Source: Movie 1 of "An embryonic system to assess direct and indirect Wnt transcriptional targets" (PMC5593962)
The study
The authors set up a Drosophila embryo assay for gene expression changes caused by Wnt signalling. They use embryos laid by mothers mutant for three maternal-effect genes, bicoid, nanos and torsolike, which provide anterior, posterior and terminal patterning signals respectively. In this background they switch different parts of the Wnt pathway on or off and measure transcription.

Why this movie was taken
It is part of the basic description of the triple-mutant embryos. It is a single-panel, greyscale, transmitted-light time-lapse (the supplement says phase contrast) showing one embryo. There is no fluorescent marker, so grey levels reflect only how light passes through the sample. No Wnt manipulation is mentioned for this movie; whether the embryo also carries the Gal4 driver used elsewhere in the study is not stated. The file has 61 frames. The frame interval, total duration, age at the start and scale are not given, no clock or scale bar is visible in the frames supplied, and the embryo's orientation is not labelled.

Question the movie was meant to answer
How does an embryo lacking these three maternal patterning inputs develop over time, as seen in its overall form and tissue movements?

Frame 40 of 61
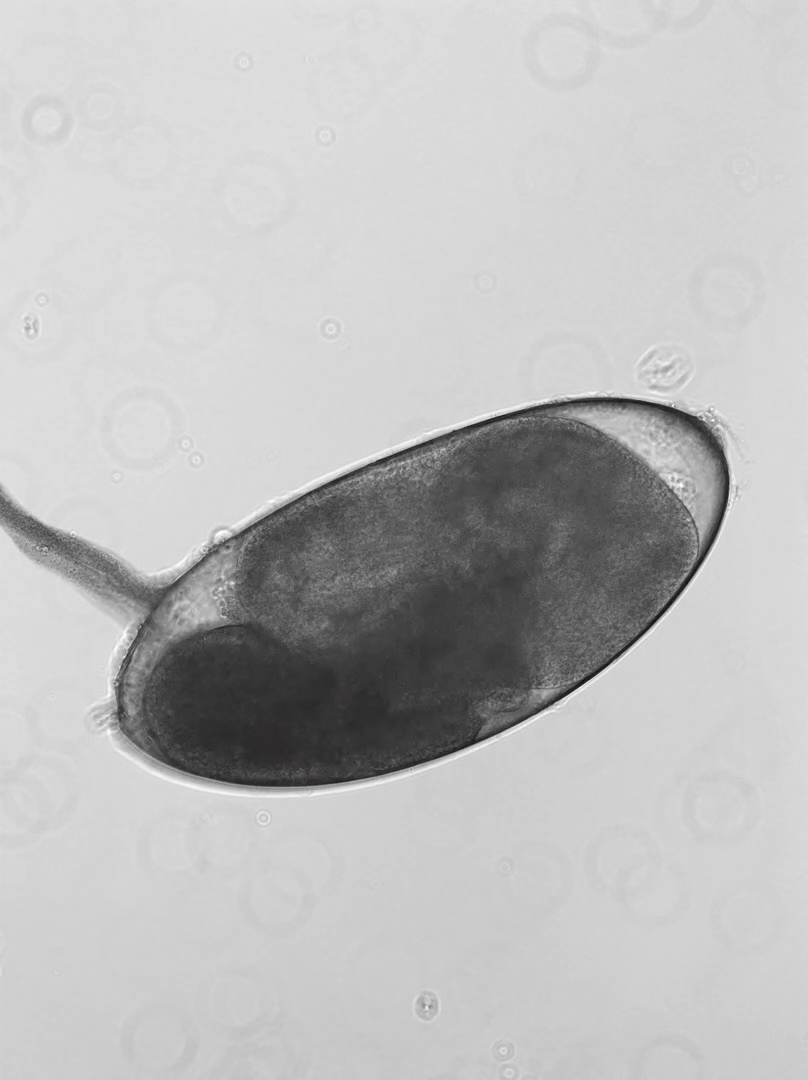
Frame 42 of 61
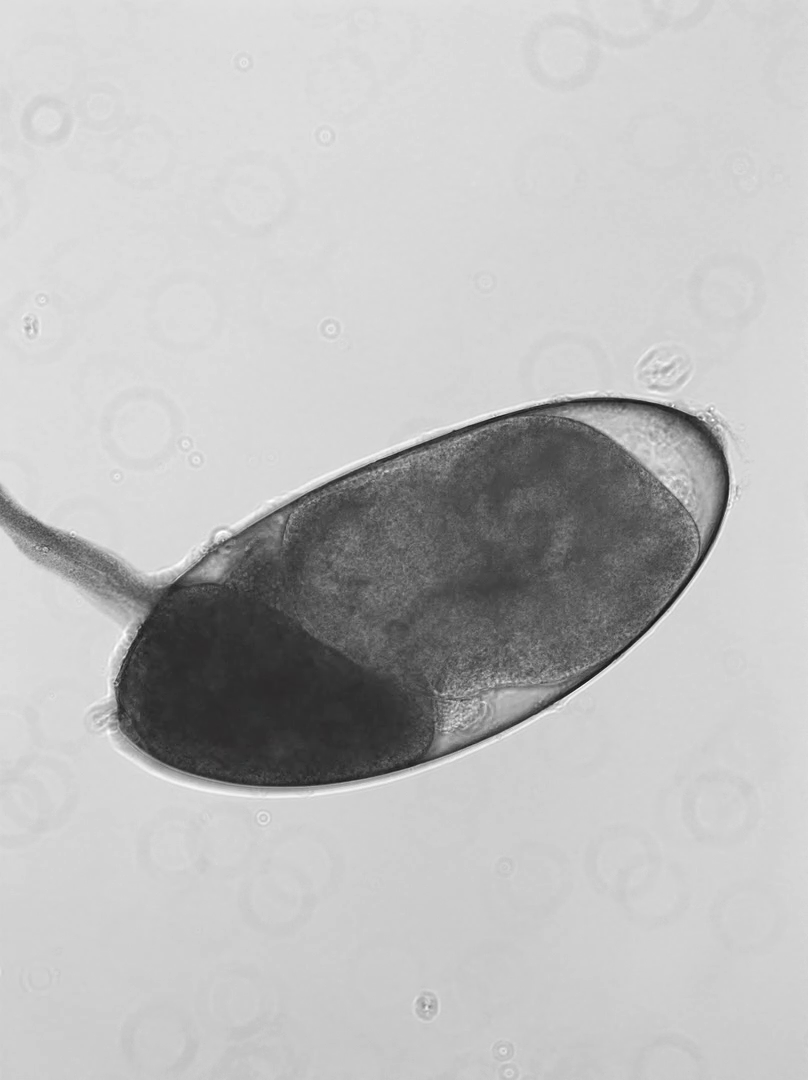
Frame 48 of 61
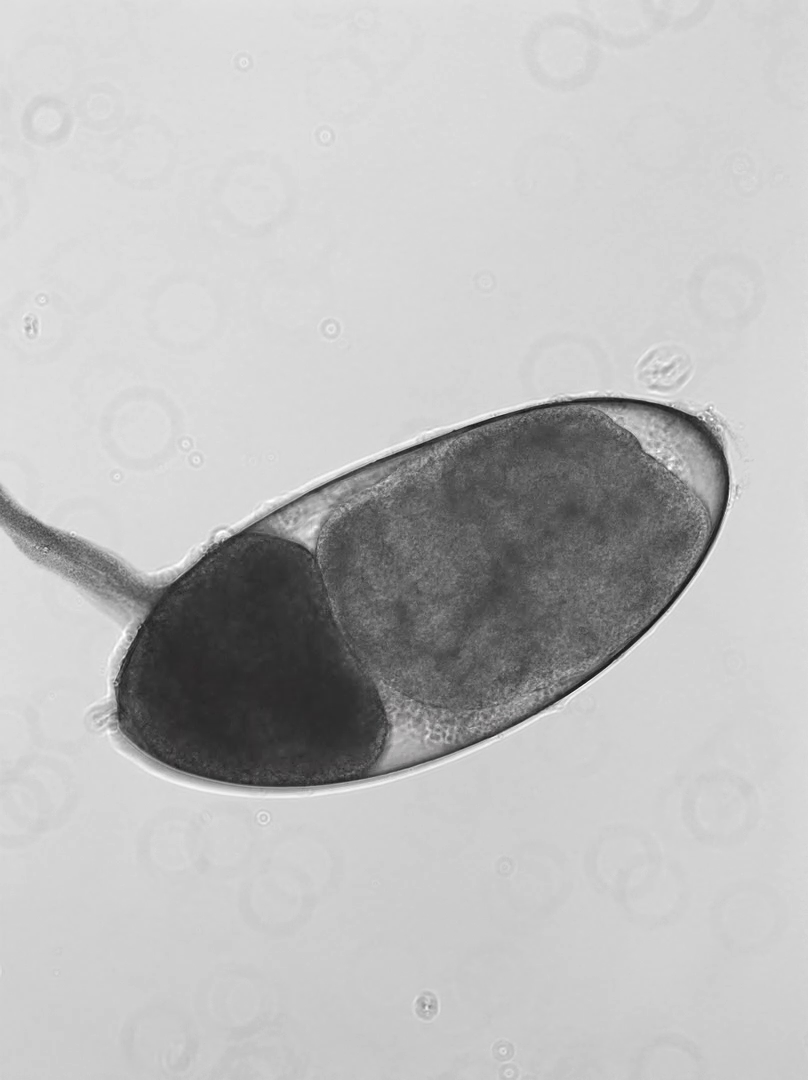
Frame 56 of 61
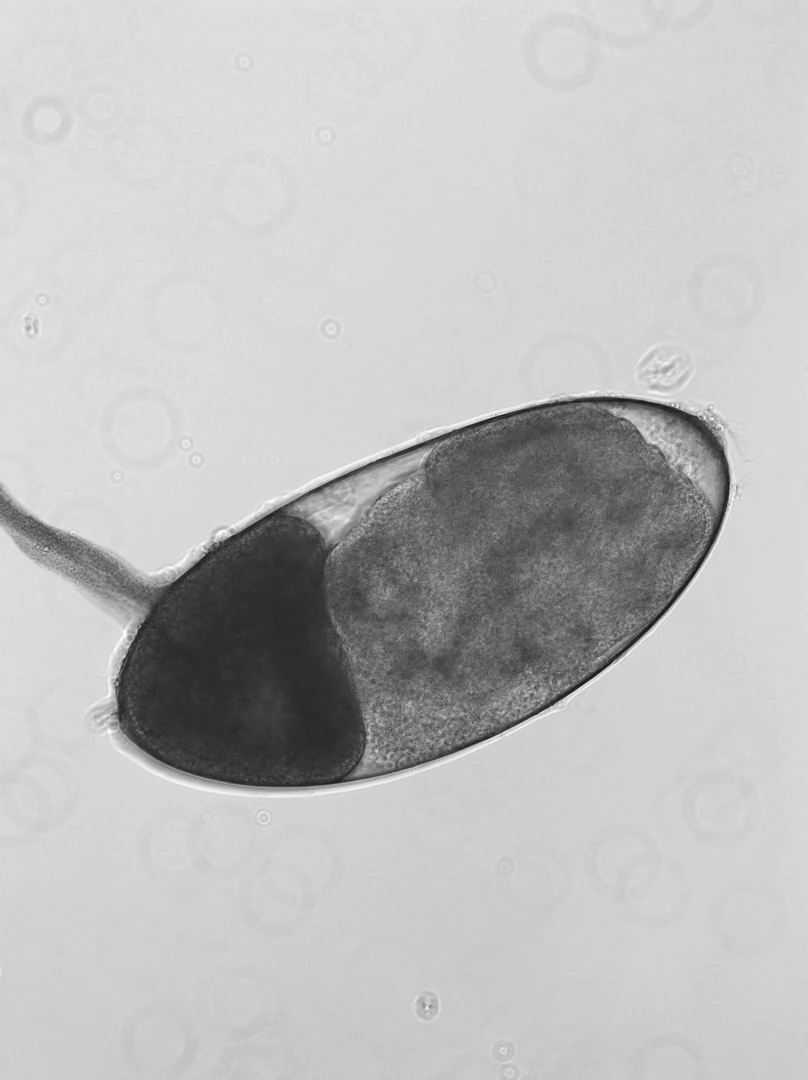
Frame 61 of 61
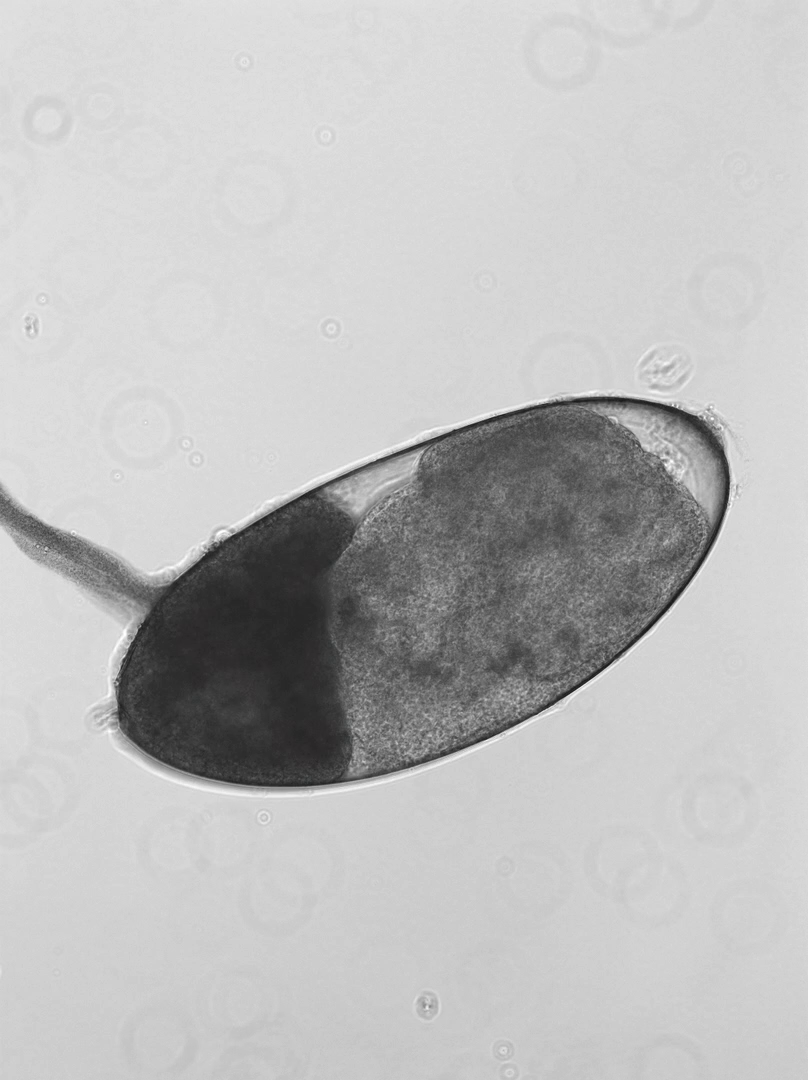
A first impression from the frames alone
The expelled yolk sac keeps deforming and partly recovers, as if its covering were contractile. The frames show a rounded sac at frame 45, a pinched dorsal bulge with a deep indentation and a ventral dent at frame 47, a rounded shape again at frame 48, then a concave rear face and a new dorsal swelling at frames 59-61. Yolk does not visibly spill. A passive bag of yolk would be expected to round up and stay round. Inference: an actomyosin-bearing yolk membrane or a thin epithelium over the yolk contracts in local episodes even after separating from the body. Established knowledge: amnioserosa cells contract in pulses, and the yolk sac has a cortical cytoskeleton. Pushing by the neighbouring tissue is the main alternative, although the sharp dorsal pinch at frame 47 forms partly away from the tissue contact.

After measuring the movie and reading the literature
Expelled fly yolk sac briefly pulses
In both filmed fly embryos lacking head-to-tail patterning, the bag of yolk pushed out of the body goes through one short spell of denting and bulging that partly recovers, which may mean its covering can contract, although no contractile protein was imaged and in one embryo the neighbouring tissue also moved.

Embryos without bicoid, nanos and torsolike function push much of their yolk out of the body as a sac inside the shell. The first reader proposed that this sac keeps deforming because its covering contracts. The deformation is real. The cause is untested: no contractile protein or covering layer is resolved, nothing was perturbed, and the frame intervals are unknown.

In Movie 1 there is one pulse. From frame 45 to 47 the sac leaves the shell dorsally and bulges ventrally; by frame 49 both changes have reversed. The ventral edge runs from -107 to -92.5 and back to -110 degrees, and the dorsal edge follows it (r 0.87 to 0.96 at three thresholds). From frame 51 to 58 the edges are nearly quiet. The ventral dent at frame 47 is visible but shallow.

A measurement goes against an independent sac in this embryo. The tissue front beside it moves too, and its vertical motion is anticorrelated with the sac edges (r -0.73 and -0.84, six intervals). Windows placed deeper in the tissue still shift several pixels. The sac moves more, about 41 px out and 45 px back, and the tissue moves away while the sac retreats. Pushing at the single step when the cleft forms cannot be excluded.

Movie 2, the only other movie, gives a second embryo with one bout. Around frames 258-284 the sac's upper edge becomes three to six times more mobile at five thresholds, without loss of sharpness, and a knob appears, flattens and returns. Tissue next to the sac keeps moving only 1.1 to 1.6 px per frame, much as before. This favours a sac-borne cause. However, the image is blurred, and the sac edge sinks during the bout, so collapse with buckling is possible.

The change at frames 57-61 of Movie 1 is different: tissue advances and squeezes the dorsal shoulder into free space, without recovery. That is passive moulding.

I keep this claim: in 2 of 2 embryos the expelled sac shows one time-limited, partly reversible bout of deformation. An active covering is my preferred inference, at about 50%. It does not extend to other genotypes, to normal yolk sacs, or to repeated pulsing.

The source paper does not describe this. The nearest paper opened reports amnioserosa, normally bound to yolk, contracting autonomously once freed from epidermis. What remains new is the bout in an already expelled sac. Fast imaging of myosin with amnioserosa and yolk-membrane markers would decide.

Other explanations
(a) Tissue movement or unseen twitches drive the pulse: about 25%. For: Movie 1 front coupling. Against: small tissue shifts, retreat of the sac while tissue moves away, near-still tissue in Movie 2. A twitch shorter than a frame would be missed.
(b) Passive slosh, recoil or buckling after expulsion: about 15%. For: Movie 1's pulse follows expulsion (frames 39-43) within a few frames, and the expulsion itself shows similar sloshing; in Movie 2 the sac is sinking or shrinking through the bout, so collapse could cause buckling. Against: Movie 1 edges were near rest at 44-45 before deforming again; Movie 2 was quiet for about 80 frames first.
(c) Visceral muscle round the yolk: about 5%, inside the 50%. For: opposed notches at frame 47, and normal midgut muscle constricts yolk-filled gut. Against: no muscle seen, and terminal patterning is removed.
(d) Artefact: about 10%, mostly for Movie 2, whose edge is blurred and threshold-based. Against: steady sharpness, five thresholds agree, knob visible by eye. Frame 271 is noisy (1.94 against 0.85). Movie 1 outlines are clear by eye.

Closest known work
Nearest opened: PMC10803605 (passages). It says amnioserosa adheres to the yolk-cell membrane through integrins, and that when its interface with the epidermis fails it goes on contracting autonomously. Same: contractile layer next to yolk, freed from the body. Differs: dorsal closure, other genotypes, no expelled sac in the passages read. Left as new: a time-limited deformation bout of an already expelled sac in bicoid nanos torsolike embryos (2 of 2), cause unproven.
PMC6231767 (passages): in the scuttle fly, possible yolk-sac membrane oscillations follow overlying serosa cells; sac attached, early stage.
PMC4786423 (passages): beetle serosa contracts, and torn serosa can squeeze the embryo as a belt; slow, another insect.
PMC9275821 (passages): midgut muscle constricts yolk-filled gut through calcium pulses; lasting folds, normal gut.
PMC3174941 (abstract only): amnioserosa cells pulsate.
Ten searches found no report of an expelled Drosophila yolk sac pulsing; only open-access titles and abstracts were searched.

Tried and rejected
Whole-sac dark threshold in Movie 1 cuts off the translucent rim and the frame-47 bulge. Movie 2 whole-sac mask is contaminated by yolk inside the body and clipped at x=560. Movie 2 radial profiles too noisy. Band scan for the ventral dent: no clear signal. First front-tissue window in Movie 1 overlaps the contact and failed at 43->44 (r 0.49); repeated with windows deeper in the tissue, the front motion remained. A travelling wave from the moving knob (frames 266-269) is not claimed; sampling is too coarse. My first version said the Movie 1 tissue was almost still; this was too strong and is withdrawn.

